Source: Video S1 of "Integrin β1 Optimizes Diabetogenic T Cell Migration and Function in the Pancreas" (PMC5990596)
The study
The authors use intra-vital 2-photon microscopy of the surgically exteriorised pancreas in anaesthetised mice to study how T cells that recognise a beta-cell antigen move in the islets and in the surrounding exocrine tissue.

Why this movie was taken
It is part of the basic description of T cell motility, with no blocking antibody or peptide. The host is a sub-lethally irradiated InsHA-mCherry mouse, whose beta cells express influenza hemagglutinin (HA) and mCherry (red, marks the islet). It received naive HA-specific Clone 4 CD8+ T cells (GFP, green) and HNT CD4+ T cells (CFP, blue), and was imaged 8 days later, while still normoglycemic. Single panel, 610 x 610 µm, projection of a 208 µm deep stack. 15 frames over 15 min; the number at lower left runs from 1 to 15, with no unit printed (probably minutes, about one frame per minute). No scale bar.

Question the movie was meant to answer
How do CD8+ and CD4+ T cells move within an islet and in the exocrine tissue around it?

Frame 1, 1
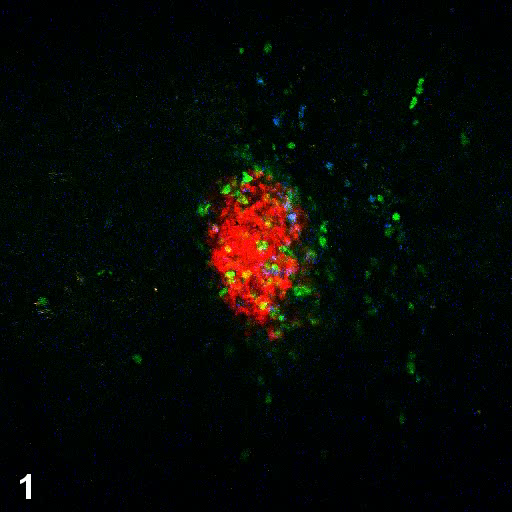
This islet is already infiltrated by T cells at an early stage of autoimmune attack, with its beta-cell mass still largely standing. The mCherry beta cells form a compact body roughly 110 by 200 µm, consistent with the mouse still being normoglycemic. Beta cells normally secrete insulin into a dense capillary bed; here they also make HA, which they can display on MHC class I to Clone 4 CD8+ cells. HNT CD4+ cells need HA peptide on class II, which in other work comes mainly from antigen-presenting cells that have taken up beta-cell material. Both populations were transferred naive, so over the 8 days they were probably primed in the pancreatic lymph node, expanded in the irradiated host and reached the pancreas through the blood.

GFP CD8+ cells now lie among the beta cells and along the islet edge, and many more are scattered through the unlabelled exocrine tissue, mostly on one flank. CFP CD4+ cells are fewer, some at the islet and some outside, occasionally beside a CD8+ cell. Because the stack is projected, overlap alone proves neither entry nor contact. The coming minutes test whether T cells crawl differently where beta-cell antigen is concentrated than in the exocrine tissue.

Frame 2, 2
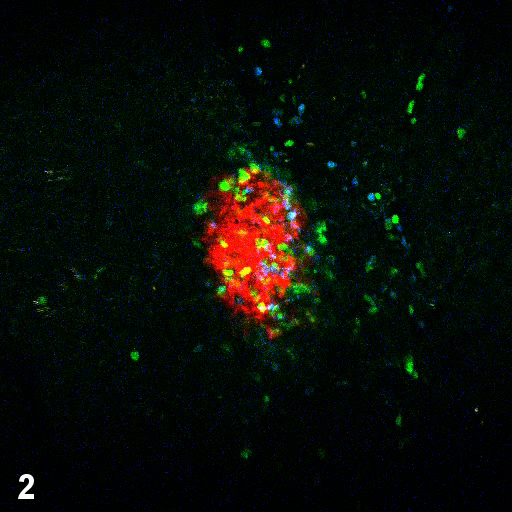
Over this interval, probably about a minute, the islet CD8+ cells mostly hold their ground while some T cells outside crawl. Several GFP cells among the mCherry beta cells and at the islet edge keep their places once the few-micrometre shift shared by the whole tissue is subtracted. That fits T cells held by HA recognition or confined by packed tissue, but one interval cannot tell these apart from ordinary pauses.

In the exocrine tissue, one elongated CD8+ cell in the distant file has slid roughly 10 µm along the file's axis, away from its neighbour, perhaps guided by a vessel or a matrix strand. A CD4+ cell above the islet shifted several micrometres beyond the tissue movement. Other exocrine T cells barely moved, and one CD4+/CD8+ pair stayed side by side, so motility there is mixed. GFP and CFP look brighter almost everywhere, so the extra visible cells are not evidence of recruitment.

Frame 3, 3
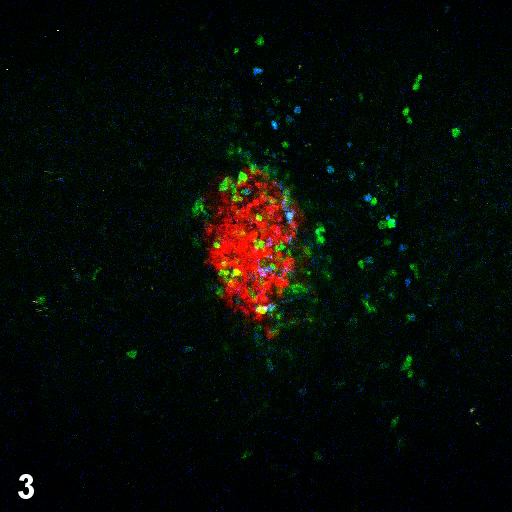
Some CD8+ cells inside the islet now crawl too, so the emerging pattern is a mix of held and slowly moving cells rather than general arrest. Near one flank, two GFP cells among the mCherry beta cells closed their gap from about 20 to 14 µm, which whole-tissue drift cannot explain, and a small GFP cell deeper in the islet shifted about 7 µm. The bright GFP cells at the upper margin and the GFP/CFP group at the lower tip kept their places. Cells that pause to test beta cells for HA and then move on would look like this, as would cells squeezing through packed tissue.

In the exocrine tissue, one CD8+ cell moved about 8 µm while the CD4+ cell beside it hardly shifted, and a faint lone CD4+ cell beyond the lower flank covered roughly 14 µm; the earlier CD4+/CD8+ pair stayed together. In the distant file, an elongated CD8+ cell became more compact and moved closer to the cell beyond it, suggesting a crawling cell slowing or turning. All signals look dimmer, so fainter cells have not necessarily left.

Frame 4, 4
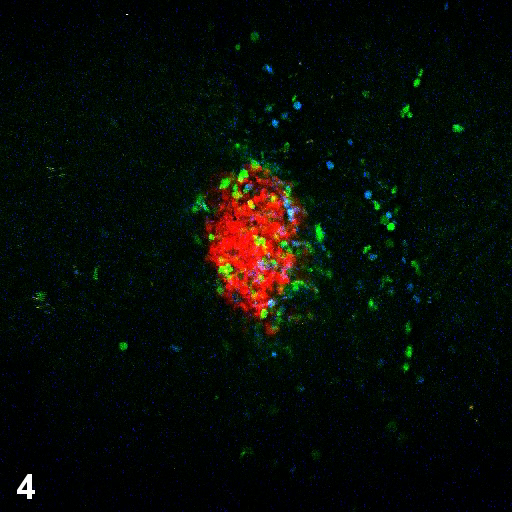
T cells are shifting more widely now, and the fastest cover about a cell diameter in one interval, outside the islet and once inside it. In the exocrine tissue, a lone CD8+ cell and a CD4+ cell beyond the lower flank each moved roughly 11-14 µm after tissue drift is subtracted, sideways and somewhat away from the islet, and a CD4+ cell above it moved about as far. If the clock is in minutes, these are bursts: in this model exocrine CD8+ and CD4+ cells average about 7 and 5 µm/min (PMC5778106).

Two CD4+/CD8+ pairs have loosened, their spacing growing from about 8 to 14-17 µm, mainly because the CD8+ cell moved. The side-by-side position noted earlier was therefore probably brief contact or chance overlap.

Inside, the upper-margin CD8+ cells again hold, while the two flank GFP cells now touch or overlap. The small CD8+ cell deep among the beta cells moved again, by about 15 µm toward the upper margin, and another reached the left edge of the mCherry cells. At the lower tip, the CD8+ and CD4+ cells moved apart. HA-rich tissue therefore does not hold every CD8+ cell in place.

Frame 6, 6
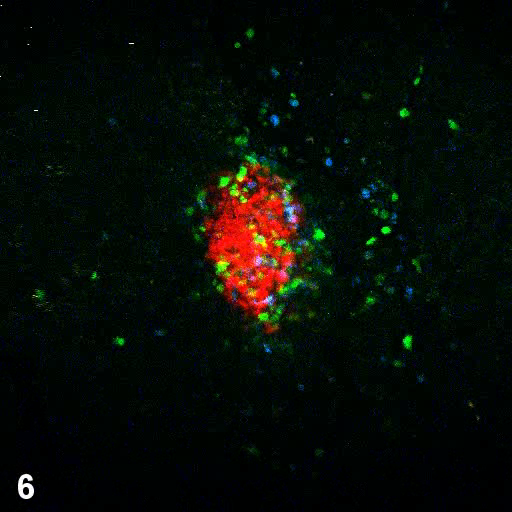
CD8+ cells crawl within and out of the islet while both T cell types make runs broken by pauses in the exocrine tissue. The small CD8+ cell crossing the beta cells went on about 10 µm and reached the upper-margin group, whose larger CD8+ cells still hold, probably engaged with antigen, though confinement remains possible. Another CD8+ cell, at the left edge, moved about 13 µm outward, clear of the mCherry cells, so this border does not trap cells. Just outside the opposite edge, an elongated CD8+ signal became round in place; two CD8+ cells lay end to end there at clock 1, so it is probably that pair bunching or overlapping.

Over the same two intervals, a lone CD4+ cell beyond the lower flank travelled roughly 25 µm, mostly sideways relative to the islet, while the lone CD8+ cell beside it nearly stopped. In the exocrine cluster, two CD8+ cells closed from about 39 to 22 µm, each leaving its CD4+ neighbour further behind, which supports brief pairing or chance overlap. In the distant file, two CD8+ cells already close together came to overlap, so they met there without showing that the path carries traffic both ways.

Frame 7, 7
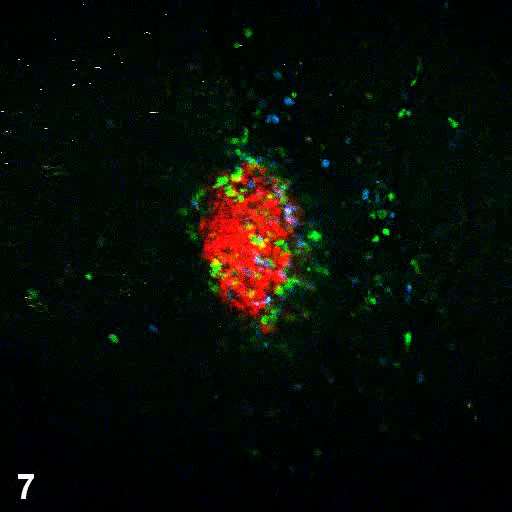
Over this step, CD8+ cells in the exocrine tissue keep crawling, while most islet T cells move only with the tissue. The islet slid about 5 µm but the distant exocrine side hardly moved, so cells must be compared with near neighbours. By that test the upper-margin CD8+ cells stay put, as they have from the start, which strengthens the case for prolonged retention there without proving HA recognition. The two left-flank CD8+ cells also stay together over this step, but they crawled to meet only a few intervals ago, so this is no more than a pause.

In the exocrine cluster, the two converging CD8+ cells closed further, from about 22 to 16 µm, and the trailing one became rounder, as if slowing. The lone CD4+ cell beyond the lower flank, the recent traveller, slowed to a few micrometres without clearly stopping. A CD4+ cell above the islet shifted about 6 µm relative to a neighbouring CD8+ cell.

Just beyond the islet's upper pole, compact CD8+ signal stretched into thin strands, probably polarised cells threading along a vessel or matrix, though overlapping cells could look similar. Their direction, into or out of the islet, remains unclear.

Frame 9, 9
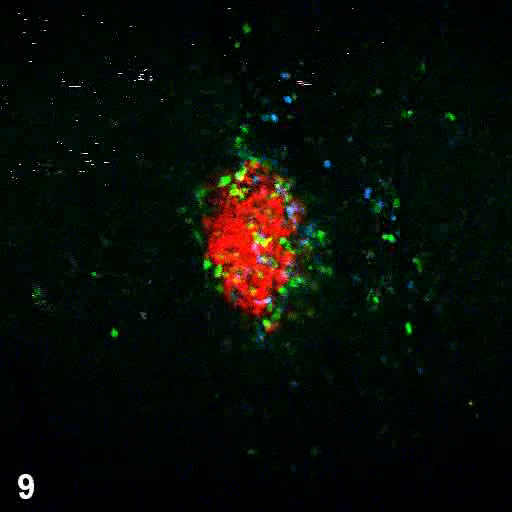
CD8+ cells at the islet's left flank are repositioning. The two GFP cells that had overlapped first spread into an oblique pair, then separated to about 15 µm, one ending at the outer edge of the mCherry beta cells. Coming together and parting within minutes suggests mobile cells passing each other, possibly scanning for HA, although overlap in depth remains possible. The upper-margin CD8+ cells still move only with the islet, so stable retention rests mainly on them.

In the exocrine cluster, the two converging CD8+ cells have met, at least in projection. A CD4+ cell above the islet moved roughly 9 µm relative to a neighbouring CD4+ cell, mostly in the later part of the interval. The CD4+ cell beyond the lower flank, though now faint, crawled a further 15-20 µm on much the same course, so this cell is a persistent traveller.

At the upper pole, the stretched CD8+ cells rounded up while remaining outside the islet, so they show no clear entry or exit. Just outside the opposite islet edge, CFP CD4+ signal now lies against the rounded CD8+ group, in projection, as if another T cell has joined it.

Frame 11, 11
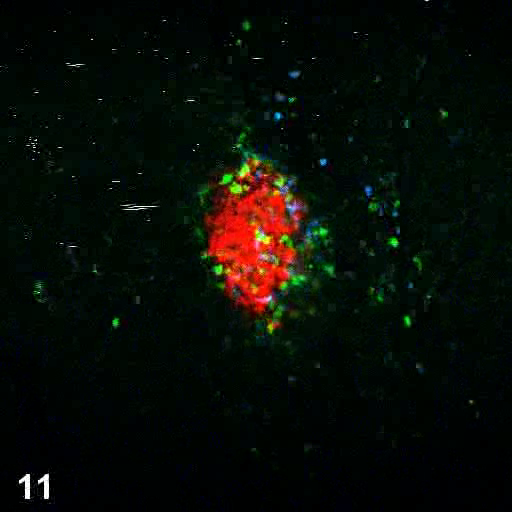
T cells in the exocrine tissue crawl on in different directions, while the upper-margin CD8+ cells stay at the islet over the same interval. Those GFP cells shift only a few micrometres relative to each other, so they may be changing shape in place, and their hold now spans the whole movie so far. HA recognition and tight packing both still fit.

At the left flank, the two CD8+ cells separated further, from about 15 to 22 µm, as the outer one slid along the islet border and faded, perhaps moving deeper.

Beyond the lower flank, an elongated CD8+ cell advanced along its own long axis, narrowing its gap to a CD4+ cell from about 52 to 42 µm. In the exocrine cluster, the two CD8+ cells that had met now share one rounded outline and shifted together by some 6-8 µm. In the distant file, a CD8+ cell, now faint, slid about 13 µm along the file's axis. Above the islet, two CD4+ cells slid roughly 10 µm in opposite directions, mainly late in the interval, which argues for independent searching over a shared directional cue. GFP and CFP are dimmer, so faded cells have not necessarily left.

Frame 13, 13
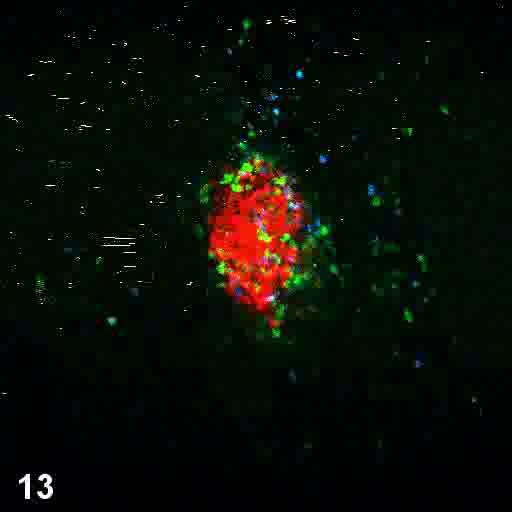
CD8+ cells outside the islet keep making short steps, while the upper-margin CD8+ cells hold their arrangement. The GFP cells there shift by only a few micrometres, so their prolonged retention continues, still without separating HA recognition from confinement.

In the exocrine tissue, one CD8+ cell steadily approached a CD4+ neighbour, from about 21 to 16 µm. After the earlier loosened pairs, this looks more like cells crossing paths than stable partnership. Beyond the lower flank, the elongated CD8+ cell advanced again, but more slowly, narrowing its gap to the CD4+ cell from about 42 to 38 µm. Above the islet, the elongated CD4+ cell became compact after a roughly 7 µm move, perhaps slowing.

At the lower tip, a CD8+ cell slid several micrometres outward beyond the mCherry cells, so that edge remains permeable. The upper-pole strands resolved into two compact cells still outside, as if they had paused. Several exocrine CD8+ cells faded, but imaging variation or depth could explain this without departure.

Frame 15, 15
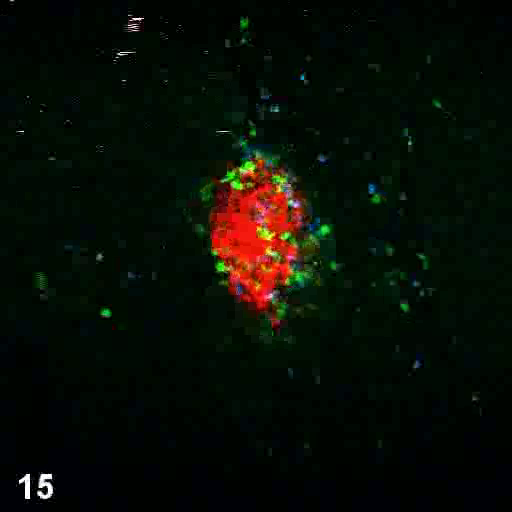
CD8+ cells outside the islet crawl on to the end, while the upper-margin CD8+ cells have kept their arrangement through all 15 frames. In the exocrine tissue, the elongated CD8+ cell on the distant flank slid about 10 µm along its own axis, mostly late, and a faint CD8+ cell in the distant file apparently moved some 15 µm along that path. The CD8+ cell beyond the lower flank narrowed its gap to the CD4+ cell from about 38 to 32 µm, and a lone CD8+ cell on the opposite side moved roughly 9 µm.

One exocrine CD4+/CD8+ pair drew slightly closer still, to about 13 µm, so here a longer association is possible. At the lower tip, the outward-moving CD8+ cell all but vanished from view, perhaps deeper or simply dimmer.

Overall, CD8+ motility is mixed in both places, with the most persistent holding at the islet. HA recognition probably contributes, but this movie, with no blocking of antigen recognition, cannot exclude confinement. The mCherry mass shows no clear loss, though 15 frames are too few to judge killing.

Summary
Beta cells in this islet express HA, the target of both transferred T cell types. Eight days after transfer, CD8+ and CD4+ cells have infiltrated while the mouse is still normoglycemic. They probably arrived through the blood after priming in the pancreatic lymph node. At clock 1, GFP CD8+ cells lie among the mCherry beta cells, along their edge and through one exocrine flank; CFP CD4+ cells are fewer.

In exocrine tissue, T cells make runs separated by pauses, up to about 12-15 µm in one interval by clock 4. Some keep a direction: one elongated CD8+ cell apparently covered about 50 µm between clocks 3 and 15, and a lone CD4+ cell about 70 µm between clocks 3 and 10. At the islet, upper-margin CD8+ cells keep their arrangement from clock 1 to 15. Others crawl: one crossed about 30 µm of beta-cell tissue to join that group (clocks 2-6), one moved from among the beta cells to outside the edge (clocks 1-6), and two met and separated (clocks 2-11). CD4+/CD8+ pairings are mostly brief. The mCherry mass shows no clear loss, but 15 minutes is too short to judge killing.

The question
The movie answers this partly. CD8+ motility is mixed in both places. At the islet, some cells hold throughout (compare clocks 1, 7 and 15) while others cross it, reposition or leave the edge (clocks 3, 4, 6, 9 and 11), in bursts as fast as those outside. In exocrine tissue, stop-and-go crawling is common and shows no shared direction toward the islet (clocks 4, 6, 11 and 15). CD4+ cells clearly crawl outside (clocks 4, 6, 9 and 11), but those in the islet are too few and overlapped to track well. Projection, tissue drift and poorer late image quality limit tracking, so this movie gives no reliable speed difference between compartments. In other work on the same model, both cell types averaged about 3.5 µm/min in islets, against 7 (CD8+) and 5 µm/min (CD4+) outside (PMC5778106). Holding suggests antigen recognition, but confinement remains possible.

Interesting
1. Two CD8+ cells just outside the mCherry edge at clock 1 bunched into one rounded group by clock 6, CD4+ signal lay against it by clock 9, and CD8+ signal stayed there to clock 15. Holding may therefore not require beta-cell contact; a peri-islet antigen-presenting cell could gather both types, as contacts among CD4+, CD8+ and CD11c+ cells occur in this model (PMC5778106). Moderately sure of the grouping, unsure of the cause. Test: label CD11c+ cells, then block MHC class I or transfer CD8+ cells of irrelevant specificity.

2. CFP CD4+ signal persists along the same islet border in the frames shown. Because beta cells are not expected to supply much class II, local antigen-presenting cells may hold CD4+ cells there; class II blockade reduced CD4+ arrest in this model (PMC5778106). Low to moderate confidence, as different cells could occupy the spot. Test: photoconvert single CD4+ cells and image class II+ cells, with and without blockade.

3. CD8+ cells line up in a distant file, and the movement seen along it is mainly one way (clocks 1-4, and a faint cell at clocks 9-15). A vessel or collagen strand may guide them; another movie of this study shows T cells moving along matrix fibers beside vessels. Fairly sure of the alignment, less of the late track, guessing the guide. Test: intravenous dextran to mark vessels, with second-harmonic imaging of collagen.

